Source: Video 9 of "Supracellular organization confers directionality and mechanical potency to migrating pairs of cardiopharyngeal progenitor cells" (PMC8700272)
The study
The authors combine computer simulations with confocal imaging of embryos of the tunicate Ciona robusta to study trunk ventral cells (TVCs), heart and pharyngeal muscle progenitors that migrate from the tail into the ventral trunk. They compare TVC pairs with single TVCs.

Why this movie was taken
It is the control, an unperturbed TVC pair in a live embryo. The caption gives nuclei as Mesp>H2B::GFP (Mesp marks the lineage of TVCs and their sister cells, the anterior tail muscles) and epidermal cell membranes as mCherry, used to orient the embryo. In the frames the epidermis is red, but lineage nuclei look red-orange and lineage cells green, closer to the caption of Video 10 (H2B::mCherry nuclei, hCD4::GFP membranes); the exact labels are therefore unsure. Lines trace nucleus centroids; the colour bar codes time, blue early to red late. Single view; scale bar 20 µm. The methods give one stack every 3.5 min for 4–5 h; the printed clock (0 to 26 s) does not fit this and is probably not real time.

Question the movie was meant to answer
What paths do the nuclei of the two TVCs follow, and how straight are they?

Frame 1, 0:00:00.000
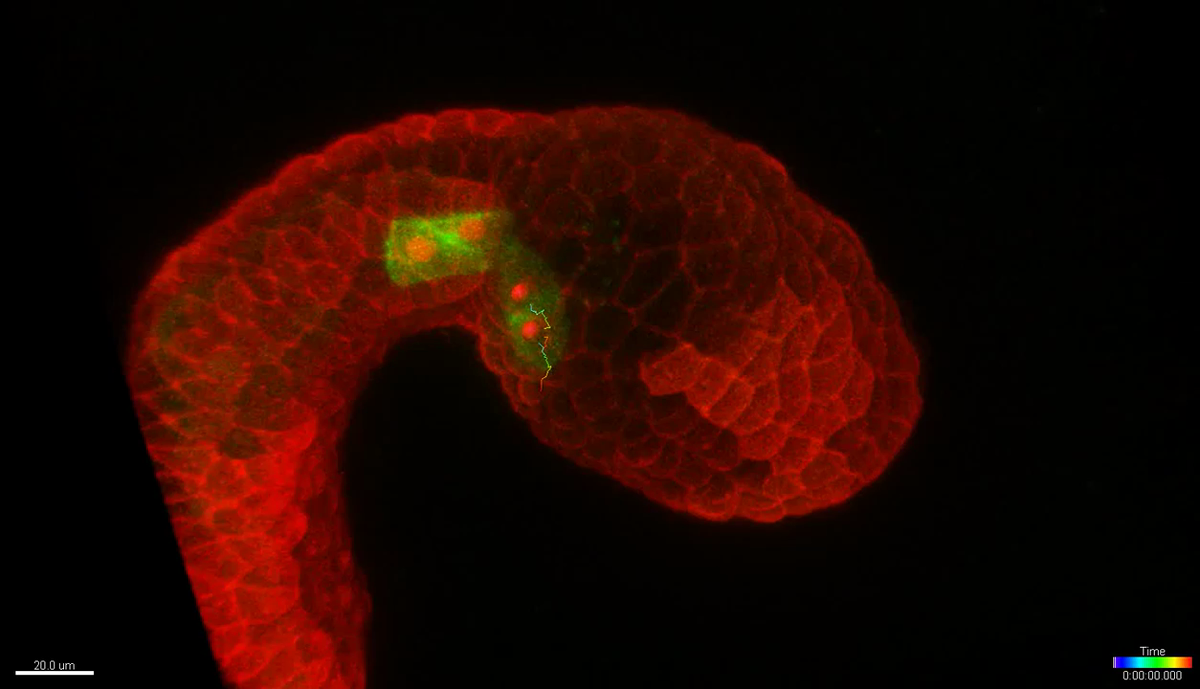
The embryo is a tailbud-stage Ciona, and the labelled cells are one flank's Mesp lineage: two trunk ventral cells (TVCs) and their sisters, two anterior tail muscle cells. From other work, each founder cell divides unequally, and FGF signalling directs the smaller daughter to the TVC fate, turning on Foxf and motility, while the larger sister stays in the tail as muscle. The TVC pair then crawls between the ventral epidermis and the trunk endoderm (PMC6320373), polarised into a leader that extends protrusions and a trailer that retracts a tapered rear. Its descendants form heart and pharyngeal muscle. As the unperturbed control, this movie asks how straight a path two attached cells take, for comparison with single TVCs.

The fates have begun to separate in space, but not completely. The muscle sisters sit as a broad, strongly labelled block in the tail base, while the two TVC nuclei lie about 10 µm apart, end to end, just inside the trunk. Fainter lineage label still runs from behind the trailer's nucleus to the muscle block, so the trailer's rear probably still reaches its muscle neighbours. Label is brightest between the two TVC nuclei, where the cells presumably meet. Migration has probably begun, and the more ventral cell is presumably the leader. The nuclear tracks are already drawn, extending ventrally beyond the pair, so they preview later positions rather than record past movement. No protrusion can be resolved at this scale.

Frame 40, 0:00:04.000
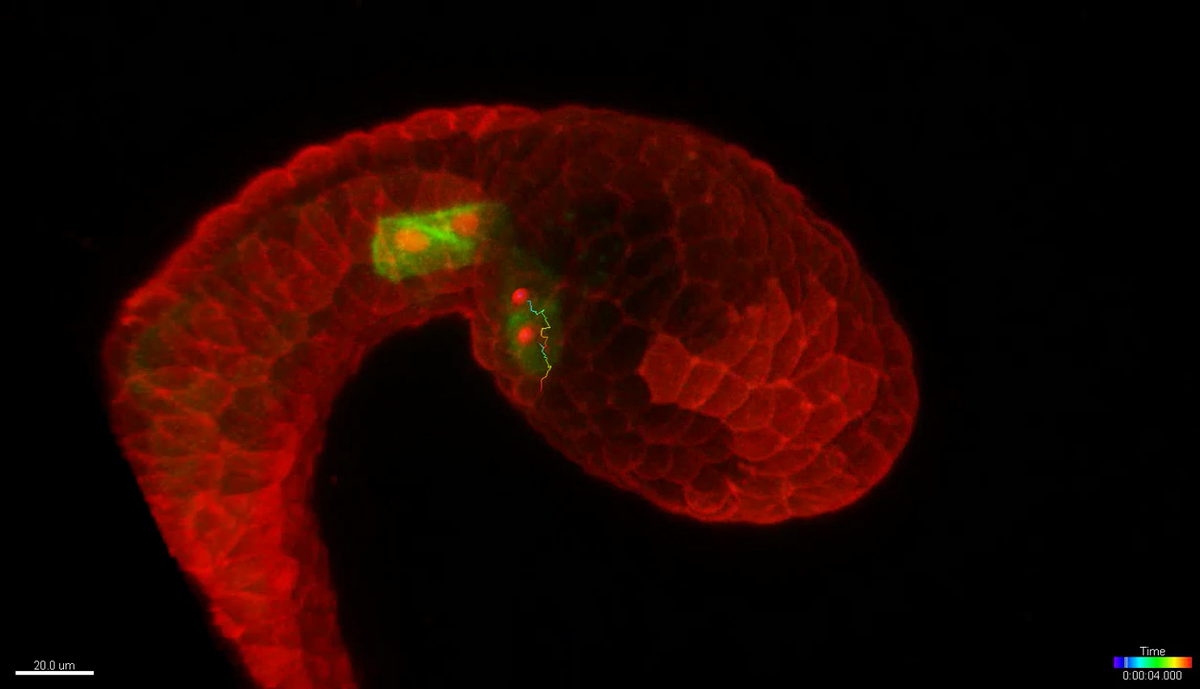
The TVC pair is advancing ventrally together, but slowly. Both nuclei move about 1.5 µm ventrally while the neighbouring trunk epidermis drifts about 1 µm the opposite way, so carriage by the trunk does not explain the step. Their spacing holds at about 10 µm. That steady spacing fits two cells that stay mechanically coupled, with the leader probably pulling on adhesions and the trailer following, although no protrusions can be resolved here.

The pair is also separating from its muscle sisters: the distance between the trailer and the nearest muscle nucleus grows by roughly 3 µm. Part of that gap is not TVC motility, because the anterior tail muscle cells shift tailward with the tail base as the tail bends and narrows. Tail narrowing probably reflects elongation, which in Ciona is driven largely by the notochord, though a change in posture could contribute. The lineage label between the two groups has thinned, perhaps because the trailer is withdrawing its rear.

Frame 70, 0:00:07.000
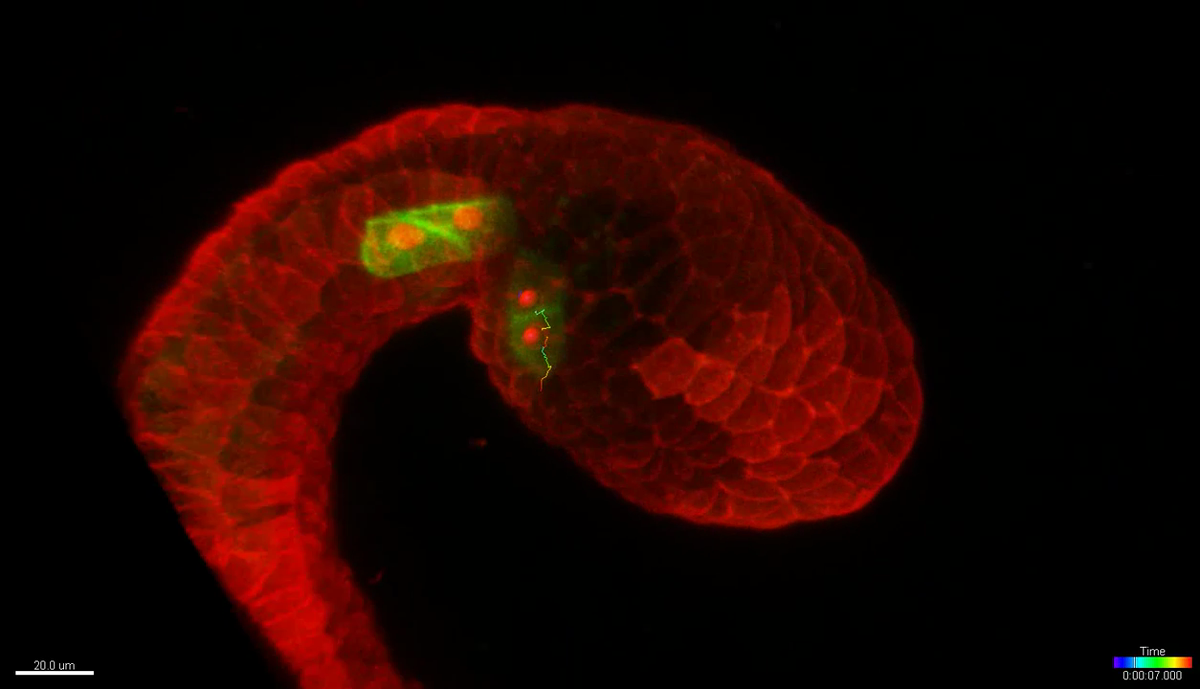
The trailer appears to come free of its muscle neighbours over this interval, although the TVC nuclei hardly advance. The lineage label that bridged trailer and muscle block parts into two, leaving an unlabelled gap, as expected if the trailer withdraws its rear while the tail base pulls away. Both nuclei move only about 1.5–2 µm, almost all deeper into the trunk rather than ventrally. The trunk epidermis drifts about 1 µm dorsally, so the pair still gains slightly on it. The nuclei stay about 10 µm apart, and the bright zone between them sharpens toward a transverse band. That band is probably where leader and trailer press together, which supports coupling more directly than spacing does.

The muscle sisters change too. Their block lengthens along the tail from about 31 to 36 µm and their nuclei spread from about 15 to 17 µm, while the tail curls further ventrally. The cells are probably being stretched as the tail elongates, although a change in viewing angle could contribute. The trailer's nucleus ends about 2 µm farther from the nearest muscle nucleus, partly through tail movement rather than TVC migration.

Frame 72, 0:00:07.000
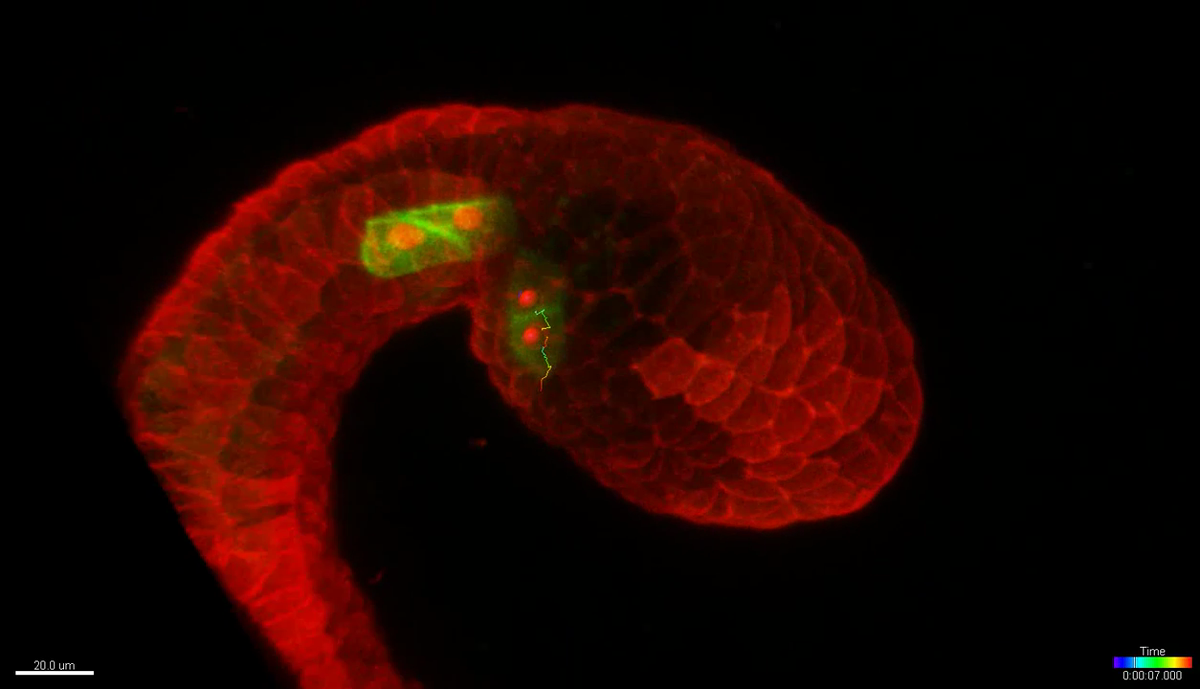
The TVC pair and its muscle sisters do not visibly change here. Both TVC nuclei, the muscle cells and the trunk epidermis keep their positions, and the clock has not advanced, so this is almost certainly the same recorded time point shown again. The stillness therefore can't be read as a pause in migration.

The held view does show how differently the two sister fates are organised. The anterior tail muscle cells meet along a long, oblique, strongly labelled boundary, probably their shared membrane, which fits cells packed lengthwise into the tail muscle. The TVCs instead meet end to end: a short bright band of lineage label crosses the pair between its two nuclei, at right angles to the direction of travel. It is probably their apposed membranes, or the two cells overlapping in projection, and either way marks their contact. The leader's label is brighter than the trailer's, perhaps from unequal expression or from the trailer lying deeper beneath the epidermis.

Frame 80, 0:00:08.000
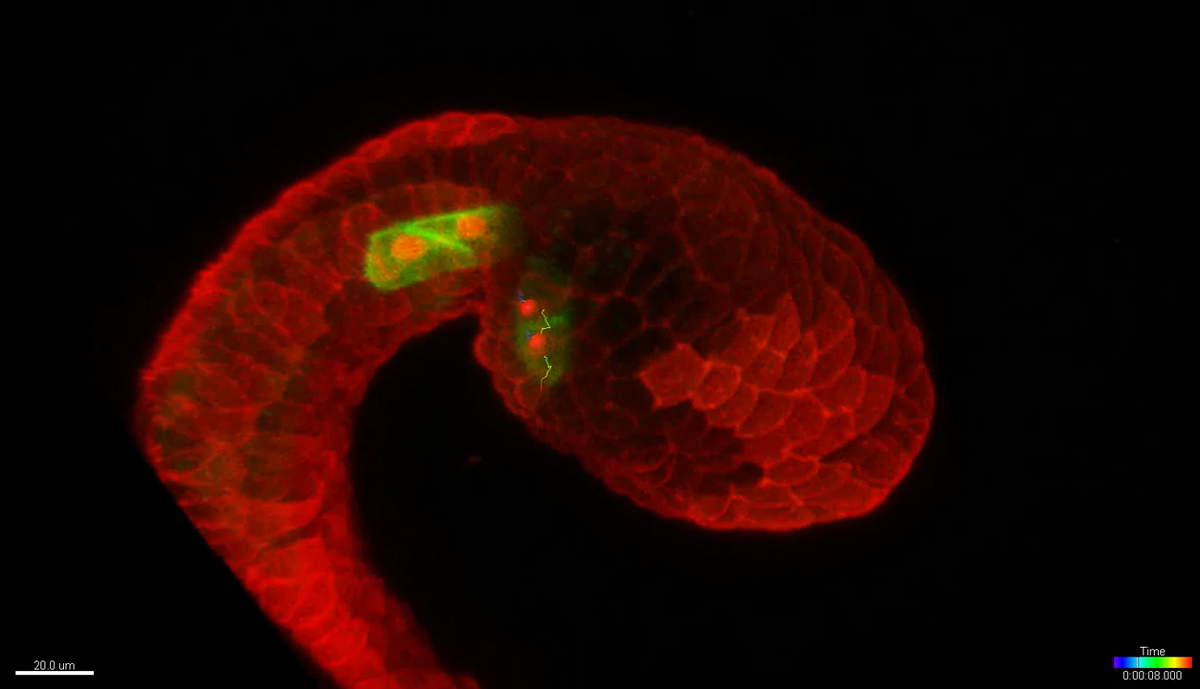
The TVC pair makes little or no headway through the trunk here. Both nuclei shift ventrally by about 2–3 µm, but the neighbouring trunk epidermis shifts by a similar amount, so most of that displacement is carriage by the embryo or drift. The nuclei stay 9–10 µm apart. This is compatible with coupling but adds little evidence for it, since carriage alone would preserve their spacing. Their low net progress extends the slow phase suggested earlier; protrusive activity could still be under way without moving the nuclei.

The tail changes more: its distal part swings several micrometres toward the trunk, tightening the ventral curl. Notochord-driven elongation within a confining egg envelope or mount could produce this, as could a change in posture. The anterior tail muscle nuclei remain 16–17 µm apart and about 26 µm from the trailer, so neither muscle stretching nor separation of the sister fates advances measurably.

Early-coded path segments now lie behind both nuclei, so the tracks record past as well as future positions.

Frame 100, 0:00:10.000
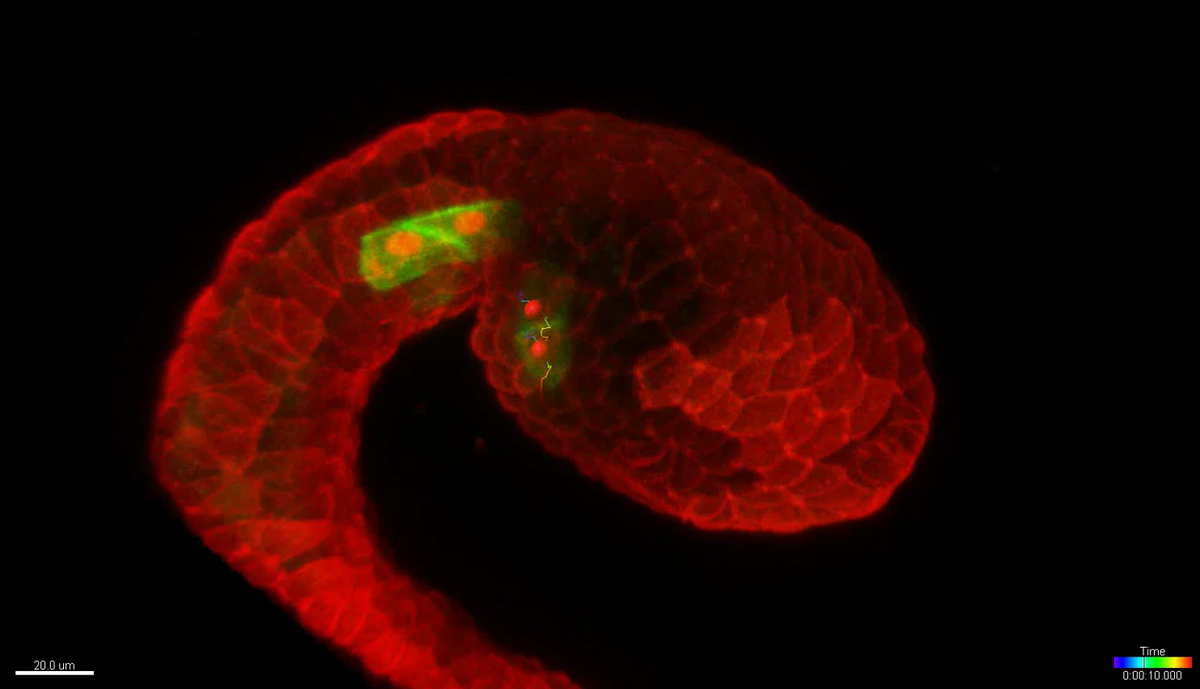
The TVC pair gains ground on the trunk here, and its two cells no longer shift in step. The trailer's nucleus first moves about 1.5 µm, mostly deeper into the trunk, then stays put, while the leader's nucleus continues ventrally by about 2 µm in all. Their spacing changes from about 9.5 to 11 µm, which is near the measurement limit. This could reflect alternating leader advance and rear retraction, as in other crawling cells, or simply nuclei moving inside cells that are changing shape. Carriage is a poor explanation for the leader's step, because the trunk epidermis drifts the opposite way, about 1–1.5 µm dorsally and tailward. Such drift masks part of the pair's advance and adds kinks to the nuclear paths that are not steering errors by the cells. The bright contact band between the nuclei persists, so the cells remain joined while they shift unevenly.

The trailer–muscle gap widens by about 2 µm, with the muscle nuclei about 18 µm apart. Meanwhile the tail bend keeps tightening, its epidermis retaining a recognisable cell pattern, consistent with bending rather than rapid cell rearrangement.

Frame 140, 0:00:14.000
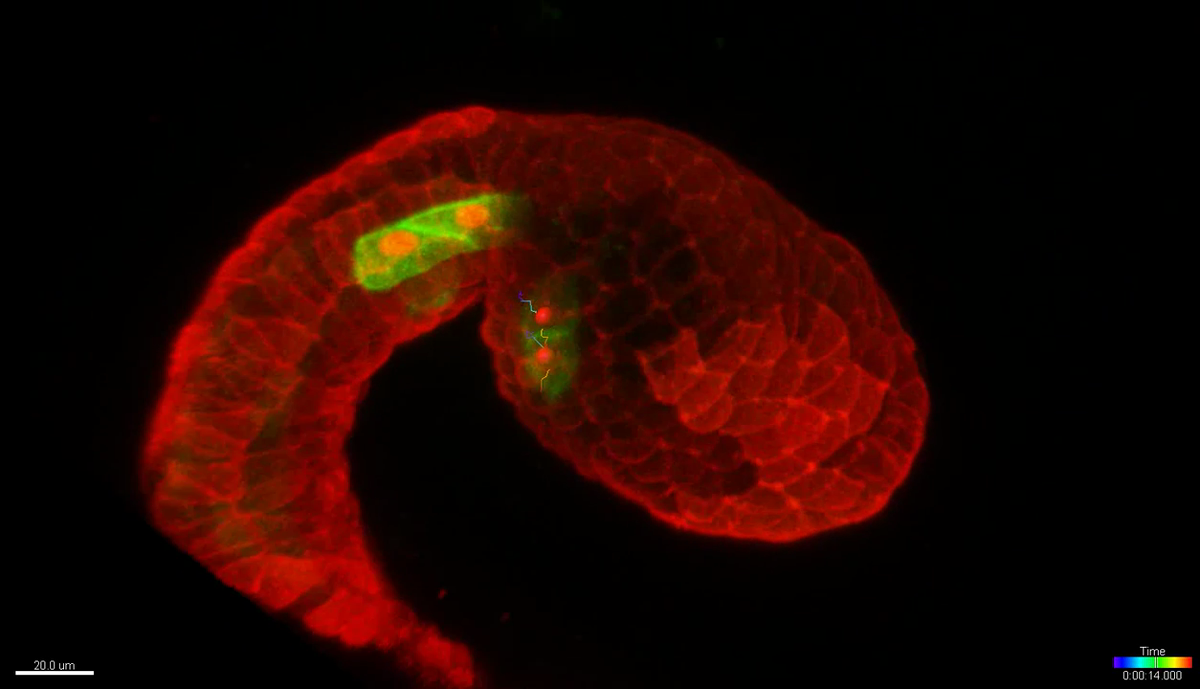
The TVC pair makes clear headway of its own. Both nuclei move about 1.5–2 µm ventrally while the adjoining trunk epidermis shifts about 2 µm dorsally, so they gain roughly 4 µm on it. Their sideways shift away from the tail partly matches flank movement and may be carriage. Midway the trailer's nucleus lags as the flank lurches dorsally, widening the spacing briefly to about 12 µm before it returns to about 10 µm. The front of the lineage label advances about 2 µm, staying some 10 µm ahead of the leader's nucleus, and the trailer's rear edge draws forward by a few micrometres. Front, contact band and rear all move ventrally, which fits whole-cell crawling better than nuclei shifting inside the cells.

The muscle sisters change too: their nuclei spread from about 18 to 20.5 µm as their block grows longer and slimmer along the tail. Stretching with tail elongation remains the likely cause. The trailer–muscle gap widens by about 4 µm, to 31 µm.

The distal tail no longer tightens toward the trunk; it opens away or tilts out of the imaged volume. A faint lineage cell beside the muscles has become clearer, possibly from the opposite flank, so rolling may contribute to these apparent displacements.

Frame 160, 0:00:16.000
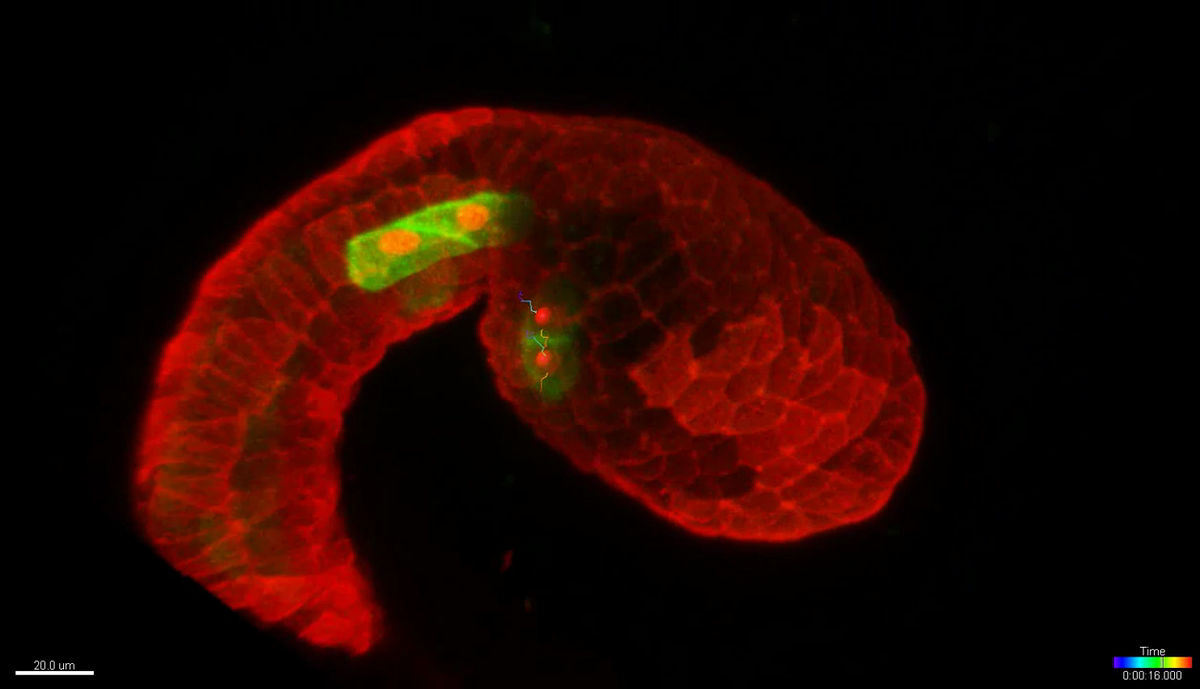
The leader makes a small step while the trailer stays put. Its nucleus moves about 1 µm ventrally, so their spacing widens from about 10 to 11 µm, and the contact band between them shifts ventrally by a similar amount. Meanwhile the flank epidermis moves about 2 µm tailward and nearly as far ventrally, while the ventral rim hardly moves, as in a slight roll. Carriage could therefore account for a step of this size, but uniform carriage would have moved the trailer's nucleus as well. This gives weak support to the tentative idea of alternating advance, with the leader moving before the trailer follows. The front of the lineage label doesn't clearly advance, so the nucleus may only be moving forward inside an already extended cell.

The muscle sisters stop separating: their nuclei stay about 20 µm apart and 31 µm from the trailer, although their block still lengthens by about 2 µm along the tail. The more distal tail opens outward, its tip disappears and its internal boundary shifts. The straight cut-off edge suggests it is leaving the imaged volume, probably by bending or rolling, rather than shortening.

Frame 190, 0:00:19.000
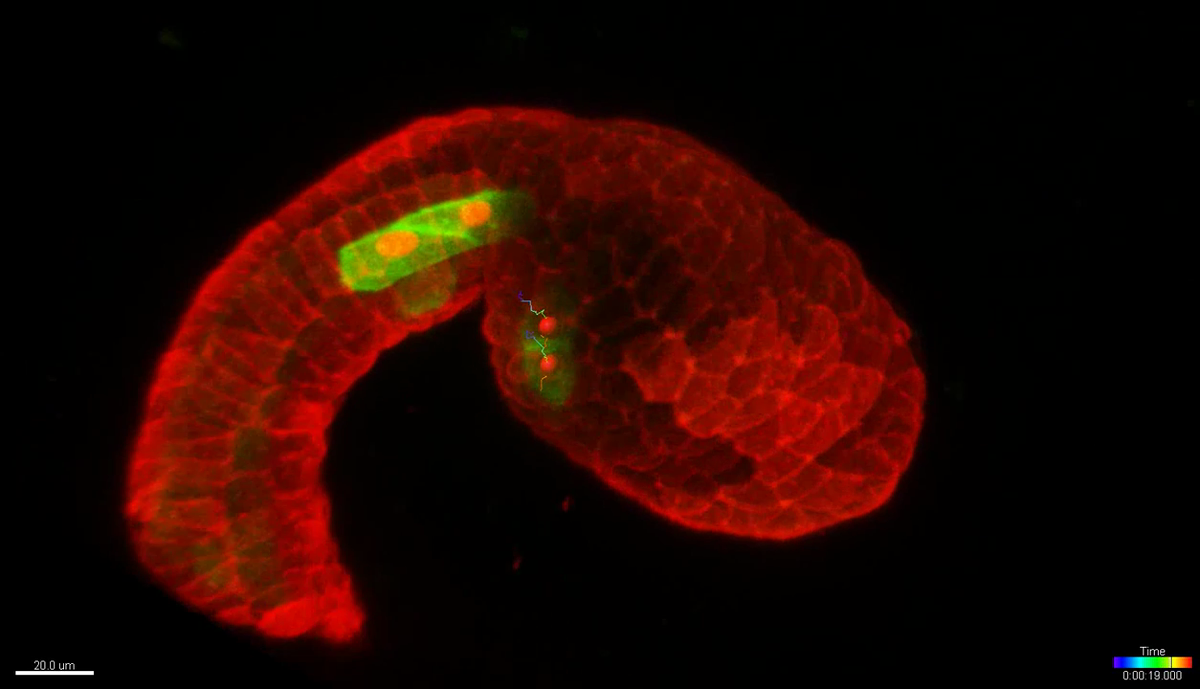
The TVC pair completes its clearest alternating step so far. The leader's nucleus moves about 1–1.5 µm ventrally first, stretching the nuclear spacing from 11 to roughly 12 µm; it then stalls while the trailer's nucleus advances about 2 µm late in the interval, restoring about 10 µm. The neighbouring trunk shifts mainly tailward rather than ventrally, so carriage alone doesn't explain the catch-up. Faint label behind the trailer also weakens, and the label ahead of the leader reaches slightly farther. Together these fit leader traction followed by rear retraction, probably driven by actomyosin contraction, though nuclear repositioning within the cells remains possible. The trailer's path also bends as it advances, so the pair's progress need not give straight nuclear tracks.

The muscle sisters resume spreading, their nuclei separating from 20 to 22 µm as the block lengthens. The trailer–muscle gap reaches about 34 µm, this time with a visible contribution from the trailer's own advance. The distal tail continues to swing outward from the trunk.

